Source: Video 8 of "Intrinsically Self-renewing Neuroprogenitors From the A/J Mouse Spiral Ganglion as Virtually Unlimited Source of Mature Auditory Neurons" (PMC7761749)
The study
The authors culture sphere-forming progenitor cells from the spiral ganglion of A/J mouse pups ("phoenix" cells), differentiate them into neurons and glia, and compare them with human fetal sphere-derived auditory neurons and with mouse explants.

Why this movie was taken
It belongs to a live calcium imaging set in which each culture type receives glutamate, ATP or kainate (100 µM). By file number and supplement order, this is a spiral ganglion explant from a C57Bl6/J pup (postnatal day 5) given ATP; no label in the frames confirms the stimulus. The explant was loaded with the calcium dye FLUO-8. Dye signal appears as a colour scale (apparently blue/purple low, through magenta to orange/yellow high) over a grey image of the tissue. Single panel. Recordings were made at one picture per second for 3 min; this file has 40 frames, so its exact time span and the moment of addition are unsure. No clock or scale bar is visible.

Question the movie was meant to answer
Does calcium signal in the explant change on exposure to ATP, and if so, where and when?

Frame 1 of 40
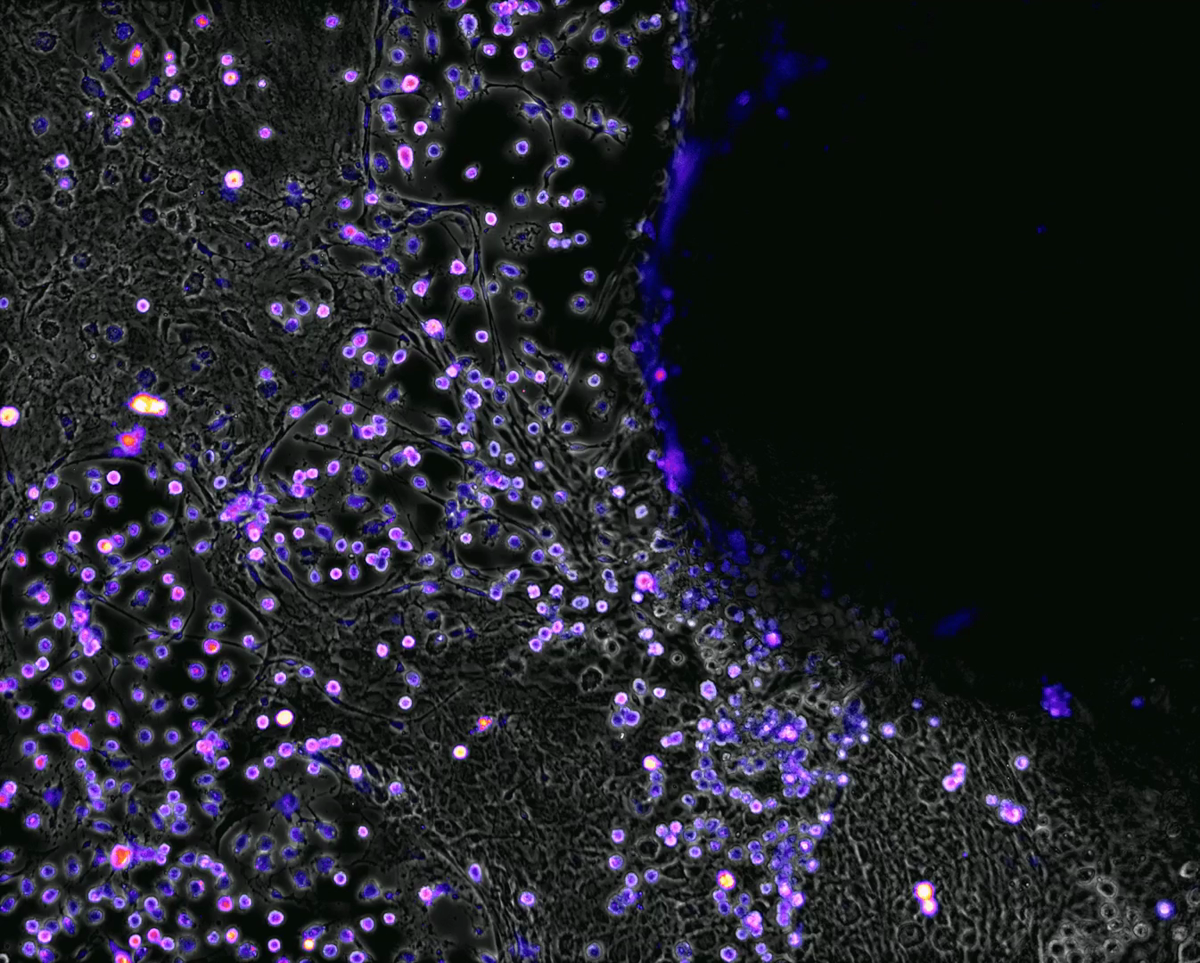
This is probably cultured spiral ganglion from a postnatal mouse, in which neurons that normally carry hair-cell signals to the brainstem live among Schwann cells, satellite glia and fibroblasts. The opaque region bordered by a dye-loaded rim is probably the thick explant body, too dense to transmit light. Cells have spread from it into a flat sheet of elongated, aligned cells that look glial or fibroblastic, with many small, round cells on and between them. Shape alone cannot identify the round cells; they could be neurons, macrophages or detached cells.

Resting cells hold cytosolic calcium near 100 nM by pumping it out or into the endoplasmic reticulum. In other cochlear preparations, ATP opens P2X channels, admitting calcium, and activates P2Y receptors, which release stored calcium through IP3. The experiment asks which cells here respond.

The culture appears to be at baseline, though the time of addition is unmarked. FLUO-8 signal is low to moderate in most round cells and almost absent from much of the flat sheet, while a few scattered cells are already very bright. Those may be active, damaged or simply heavily loaded, since a single-wavelength dye also reports thickness and uptake. Only change from this pattern can reveal a response.

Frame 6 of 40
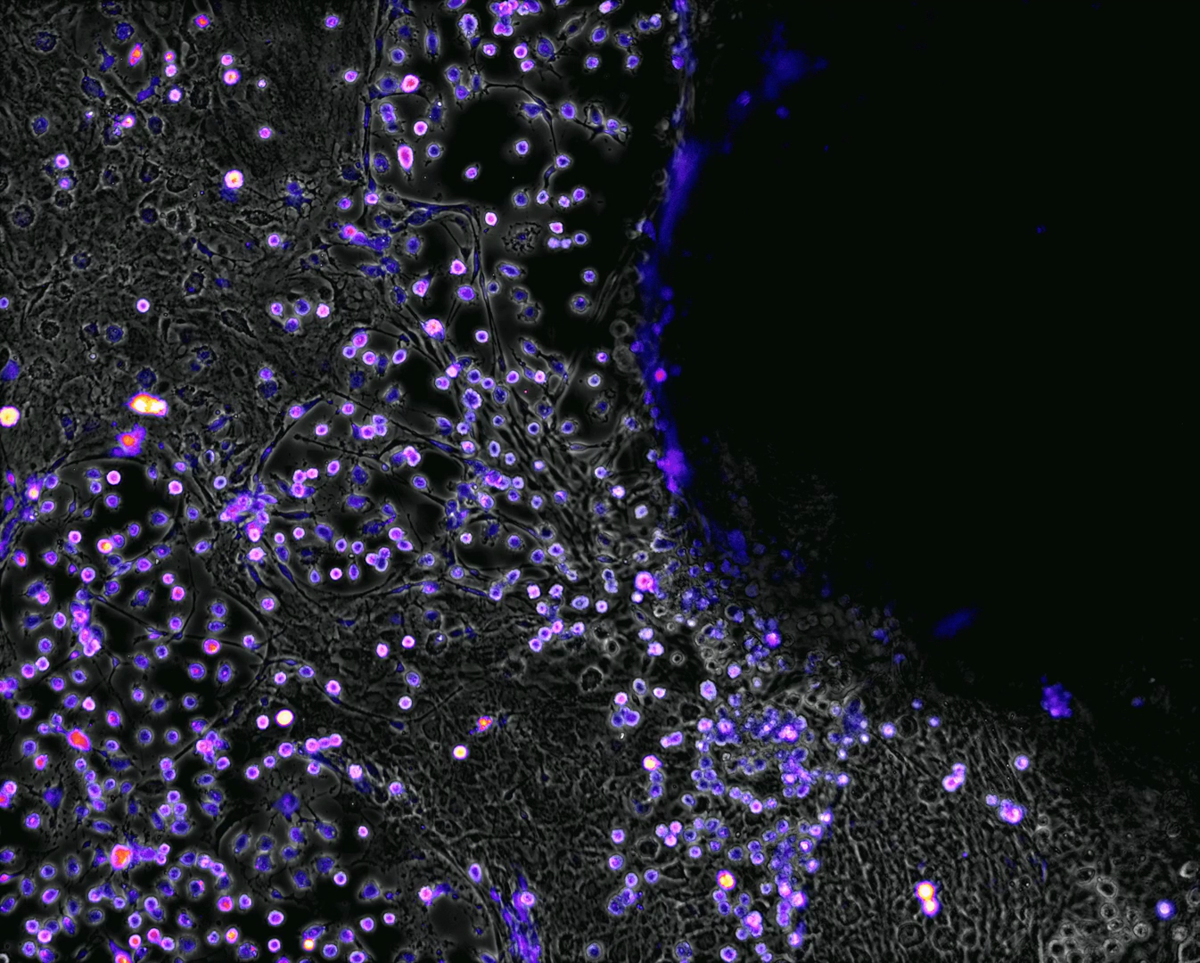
Calcium is beginning to rise in small groups of elongated cells, while most round cells hold their starting signal. The first clear change is in a strand of aligned, spindle-shaped cells at the lower edge of the field. Its faint FLUO-8 signal strengthens from about frame 2 and extends along the strand, staying up through frame 6. A second group at the left edge brightens only by frames 5–6, in cells that were nearly dark before. Because the cells stay in place as they brighten, this is more likely a calcium rise than movement or uneven loading.

The responders look like Schwann cells or fibroblasts, though shape alone cannot settle it. If ATP is arriving, P2Y-driven store release, P2X entry or both could explain the rise. Separate, staggered starts at the field's margins would fit uneven ATP arrival or waves entering from beyond view, but spontaneous activity remains possible. The already bright cells barely change, but they sit near the top of the display range, where a rise could be hidden, so whether they are heavily loaded, damaged or active stays open.

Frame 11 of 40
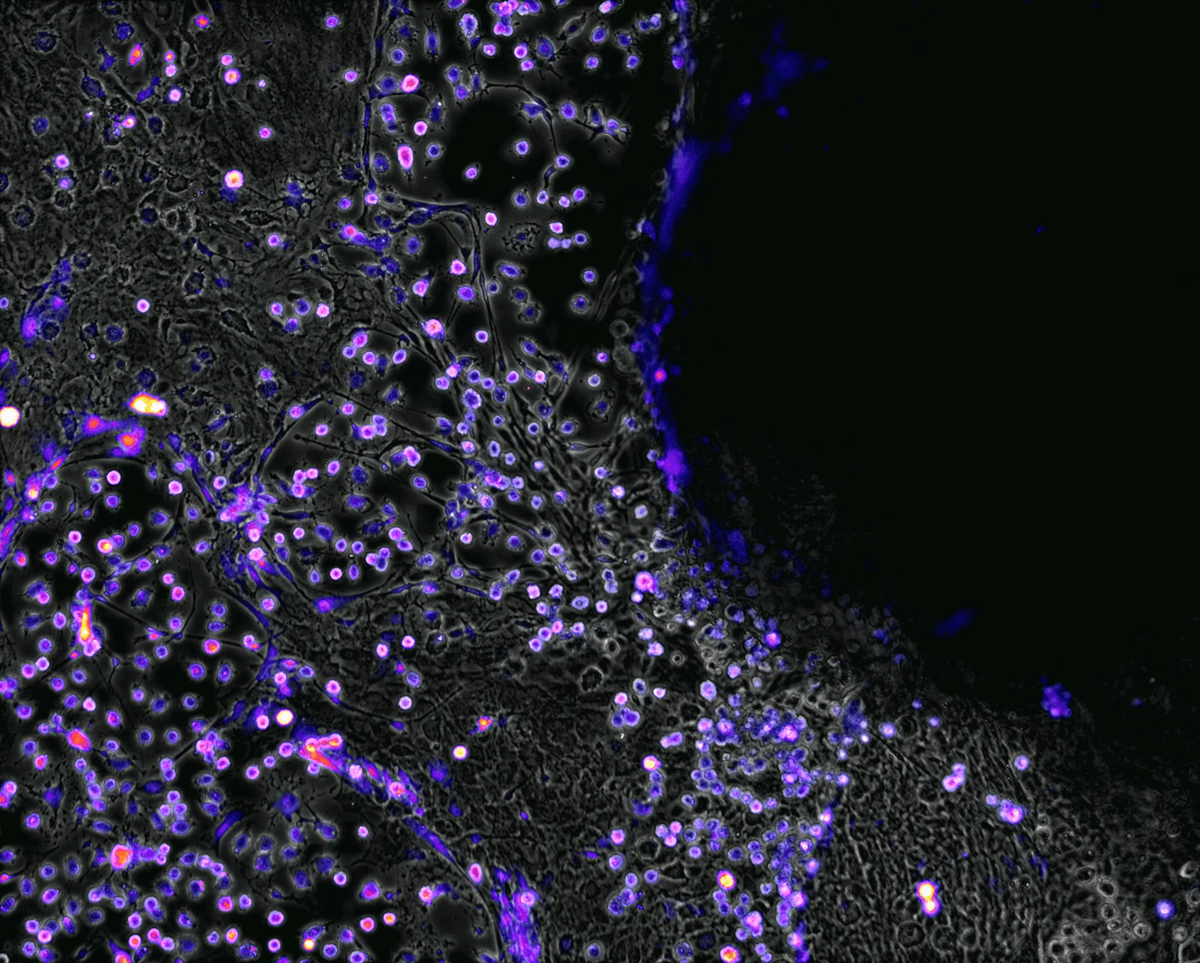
The calcium rise is now recruiting cell after cell along the strands of elongated cells that border the islands of round cells. Near the left edge, a cell beside the very bright pair switches on by frame 7, and an elongated cell within the nearby island climbs to strong FLUO-8 signal by frame 8. A round cell at the edge that was very bright from the start also steps up at frame 7, so at least one such cell is probably responsive rather than dead. The strand curving around the island then fills in. From frames 8 to 11, the diagonal strand brightens until it nearly joins the earlier responders at the lower edge, while new cells light up farther up the left side and between islands.

Each cell rises within a frame or two and mostly stays high, which suggests store release sustained by calcium entry. The spread toward the explant fits ATP diffusing inward, but cells could also relay the signal through gap junctions or their own released ATP. Most round cells and the explant rim remain unchanged, so they may lack suitable receptors, be poorly responsive, or not yet have been reached.

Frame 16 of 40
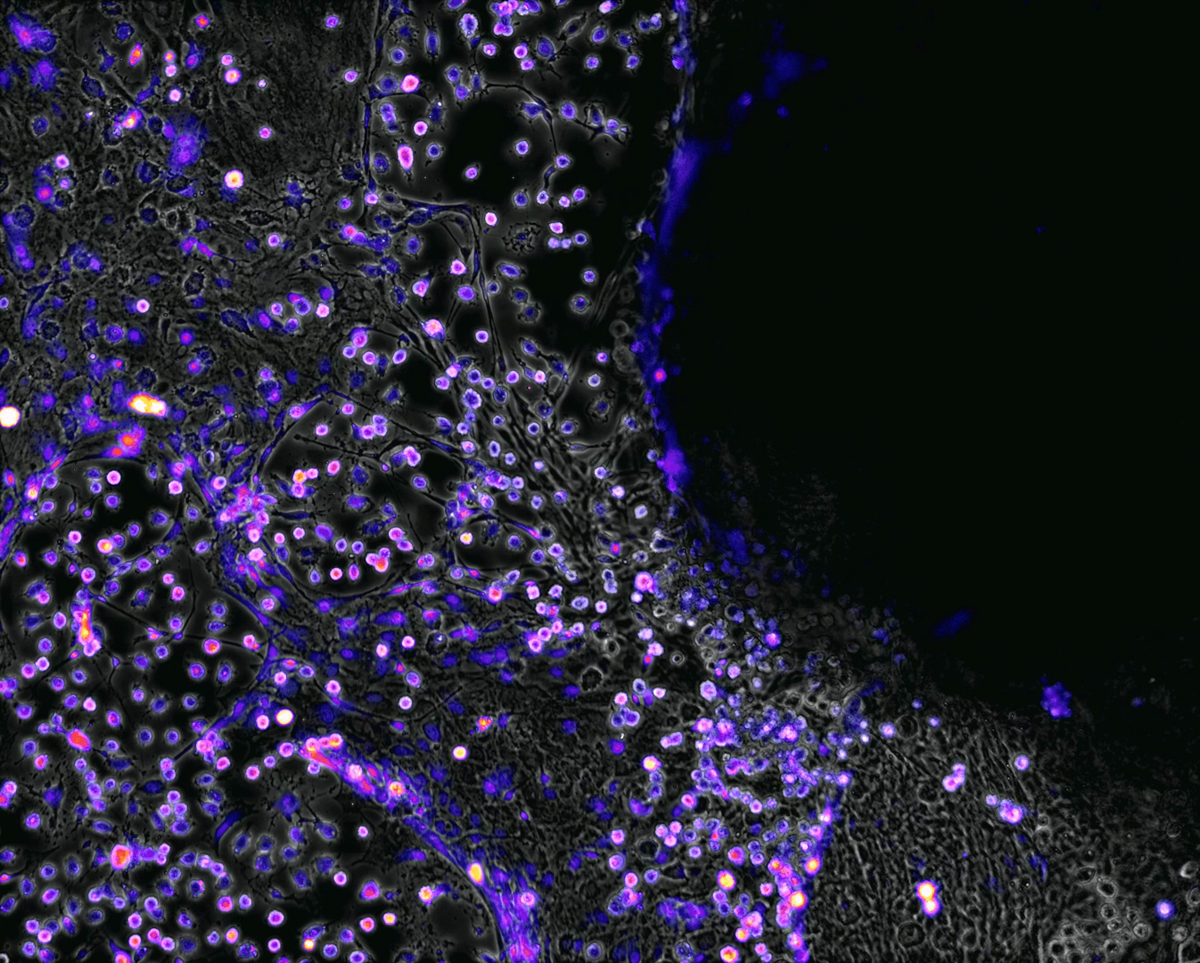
The calcium response has now moved into the flat sheet itself, which was almost silent at the start. FLUO-8 signal rises by frame 12 in the band between the islands of round cells and by frame 13 in a patch far up the sheet. By frame 14 dozens of cells are up, including many around the very bright pair. The lower end of the round-cell cluster near the explant has also begun to rise, with several cells bright by frame 16.

Most new responders lie within a few cell widths of cells that were already active, so the response widens as a broad, uneven front rather than starting everywhere at once. ATP spreading through the bath, a local cell-to-cell relay or both could produce such a front. The distant patches that start ahead of it fit a dissolved stimulus better than relay through contacts. A few round cells within the islands also brighten, so that population is not uniformly unresponsive.

The strands stay high, but an early responder at the left edge dims by frames 12–13, so some rises are transient, as expected when calcium pumps outpace release. The explant rim, upper islands and sheet on the explant's far side remain largely unchanged.

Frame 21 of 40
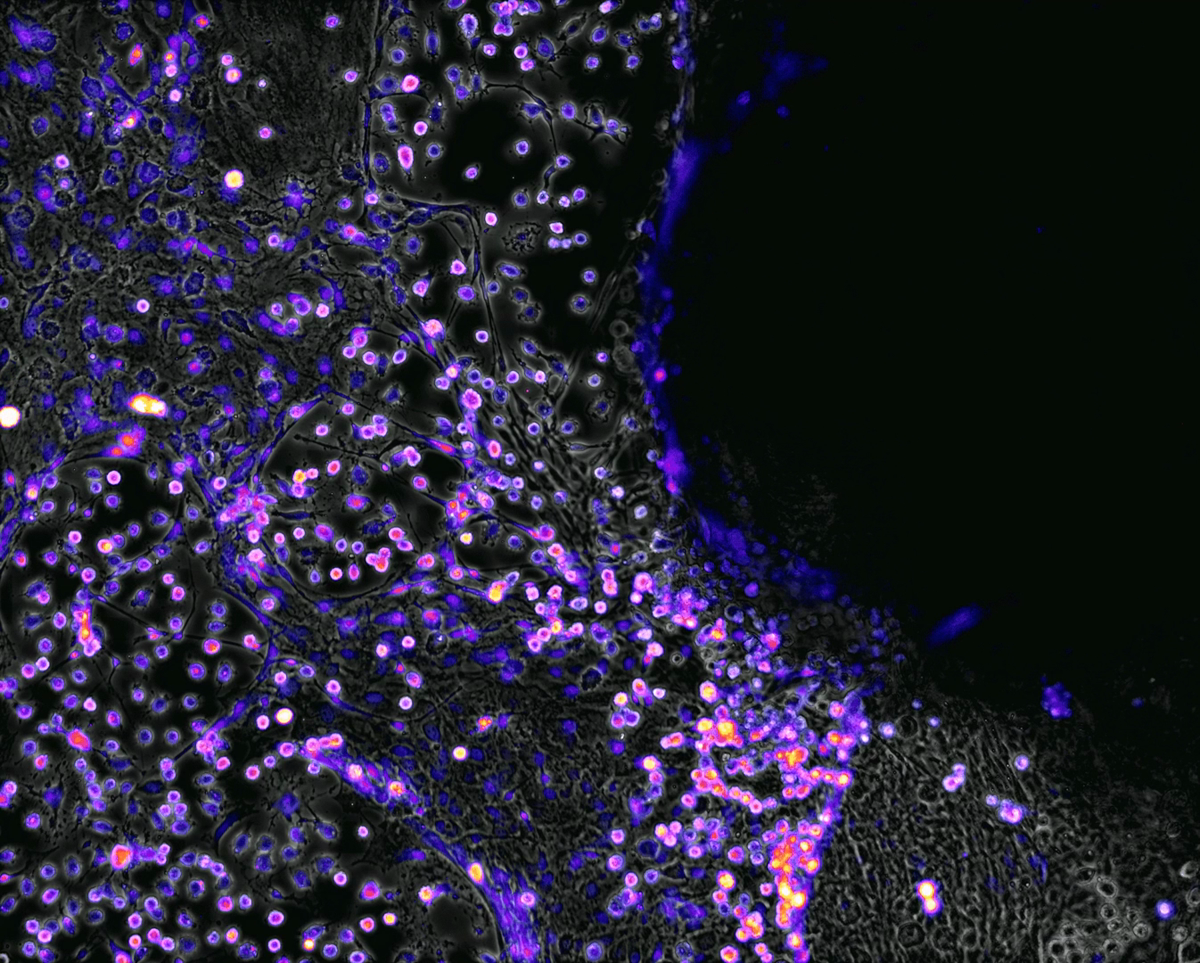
The calcium response now builds through the packed round cells beside the explant and becomes strongest there. The cluster's lower end, which had already begun to rise, is strong by frames 17–18; its upper part follows around frame 19, and round cells nearer the explant by frames 20–21. The rim beside them also brightens over frames 19–21, so this part of the explant, quiet until now, was probably just reached late. Piled-up cells add their dye signals, so the cluster's brightness may overstate its calcium level.

This ordered advance over several frames fits ATP diffusing toward the explant, perhaps boosted by ATP the cells release themselves. Delay cannot explain everything: almost all round cells in the lower-left islands stay flat although neighbouring strands rose much earlier, so they probably differ in receptors or health. The sheet just beyond the cluster also stays nearly silent, through weak responsiveness or poor dye loading.

Meanwhile, more cells in the upper-left sheet switch on, but the first responders are already recovering. By frame 21 FLUO-8 signal in the diagonal and left-edge strands has lost more than a third of its rise, so pumps there probably now remove calcium faster than it enters, while the strand curving around the island holds.

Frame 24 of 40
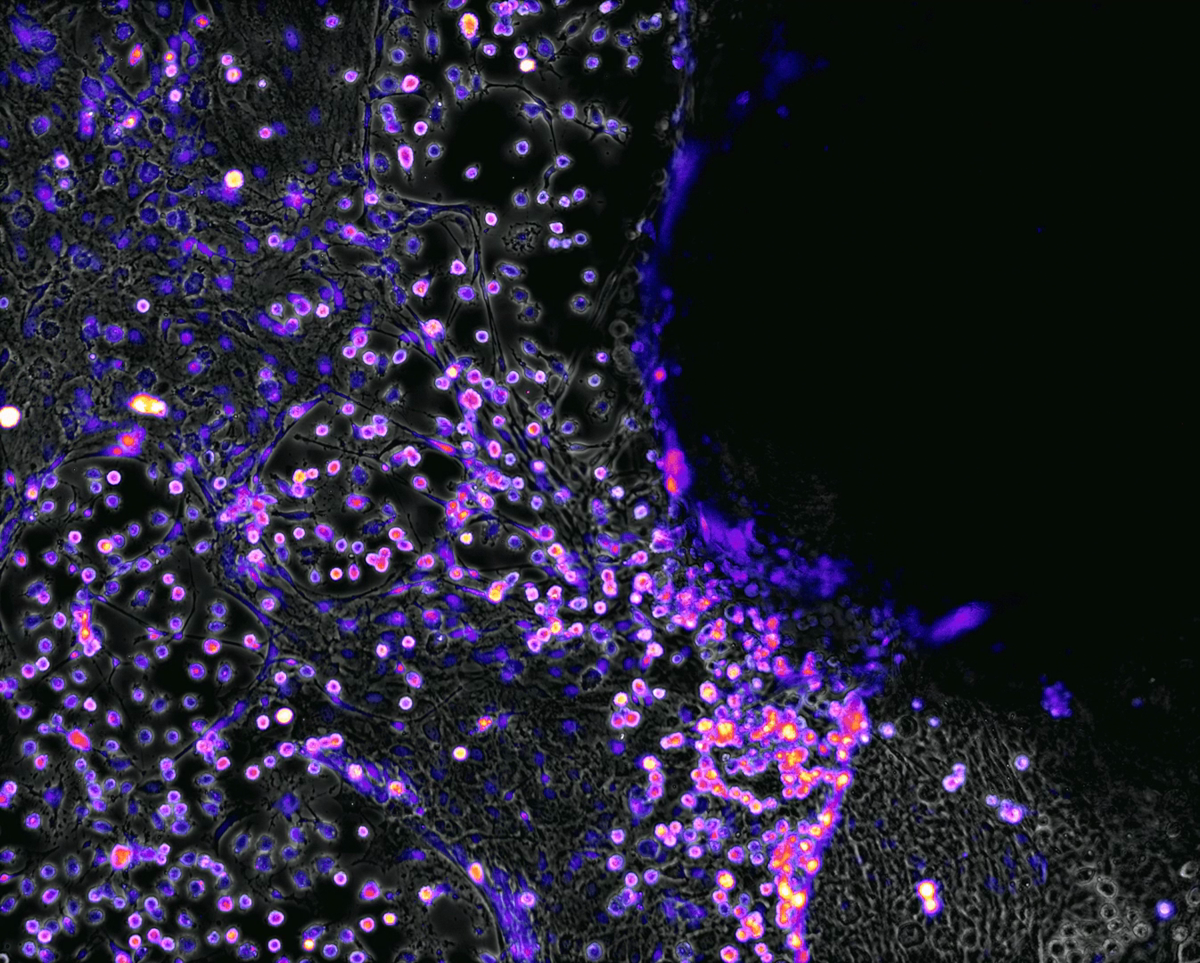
The calcium response is now entering the explant's edge. In the neighbouring cluster, a pocket of round cells that had lagged jumps to strong FLUO-8 signal by frame 22, and the cluster's corner nearest the explant follows through frame 24. Cells along the explant's lower margin then brighten over frames 22–24, most strongly at a spot on the rim above the cluster. The rim climbs more gradually than single cells do, probably because ATP penetrates dense tissue slowly and its blurred signal sums many cells switching on at different times.

Two isolated cells in the upper island, previously quiet, also fire at frames 22 and 23. Contact-based relay cannot easily explain them; dissolved ATP or spontaneous activity could.

The upper rim stays flat, perhaps not yet reached. Most of the sheet beyond the cluster also stays silent despite bordering strong responders, so low receptor expression or poor dye loading now looks likelier there than delay. It is not wholly inert: a small patch of elongated cells within it has been brightening weakly and slowly.

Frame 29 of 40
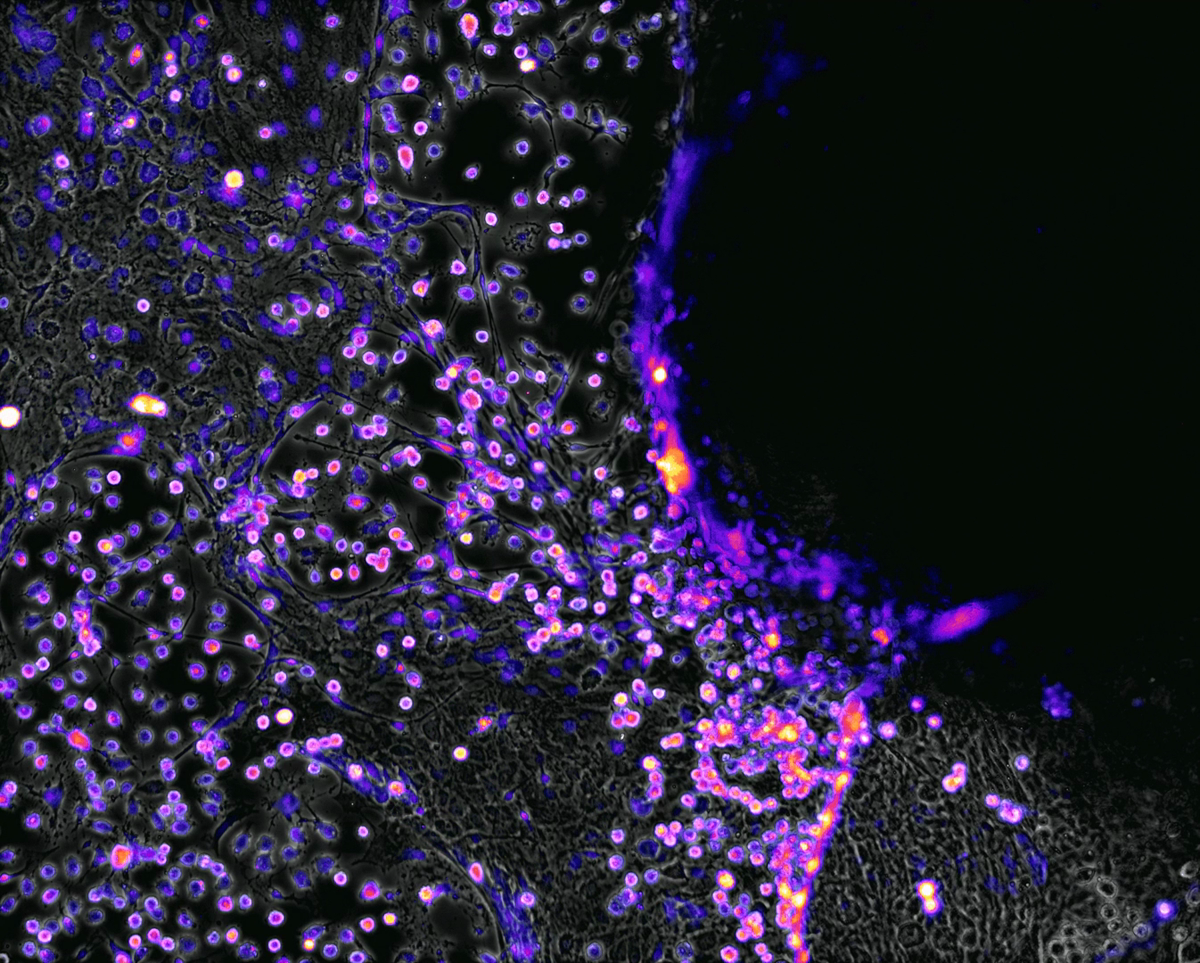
The explant's edge is now responding strongly, while cells that responded earlier continue to clear their calcium. On the rim above the cluster, FLUO-8 signal climbs through frames 25–28 and then levels off. A single round cell farther up climbs to near the top of the scale by frame 28, and the surrounding upper rim rises gradually. This supports the earlier suspicion that the upper rim had simply not been reached. The margin's lower projection also strengthens, and a cell near it switches on at frame 29. A few round cells just beyond the cluster brighten too, though the sheet under them shows only the weak, slow rise of its small patch.

Meanwhile signal falls across the upper-left sheet, the band between the islands and the strand at the lower edge. Round cells of the lower-left islands hold steady, so bleaching is unlikely. Pumps are probably returning calcium to the stores and out of the cell as receptors desensitize or surface enzymes break down ATP. The packed cluster largely stays high, consistent with its later start or slower clearance, and the thin strand along its outer border fills in to a continuous bright line.

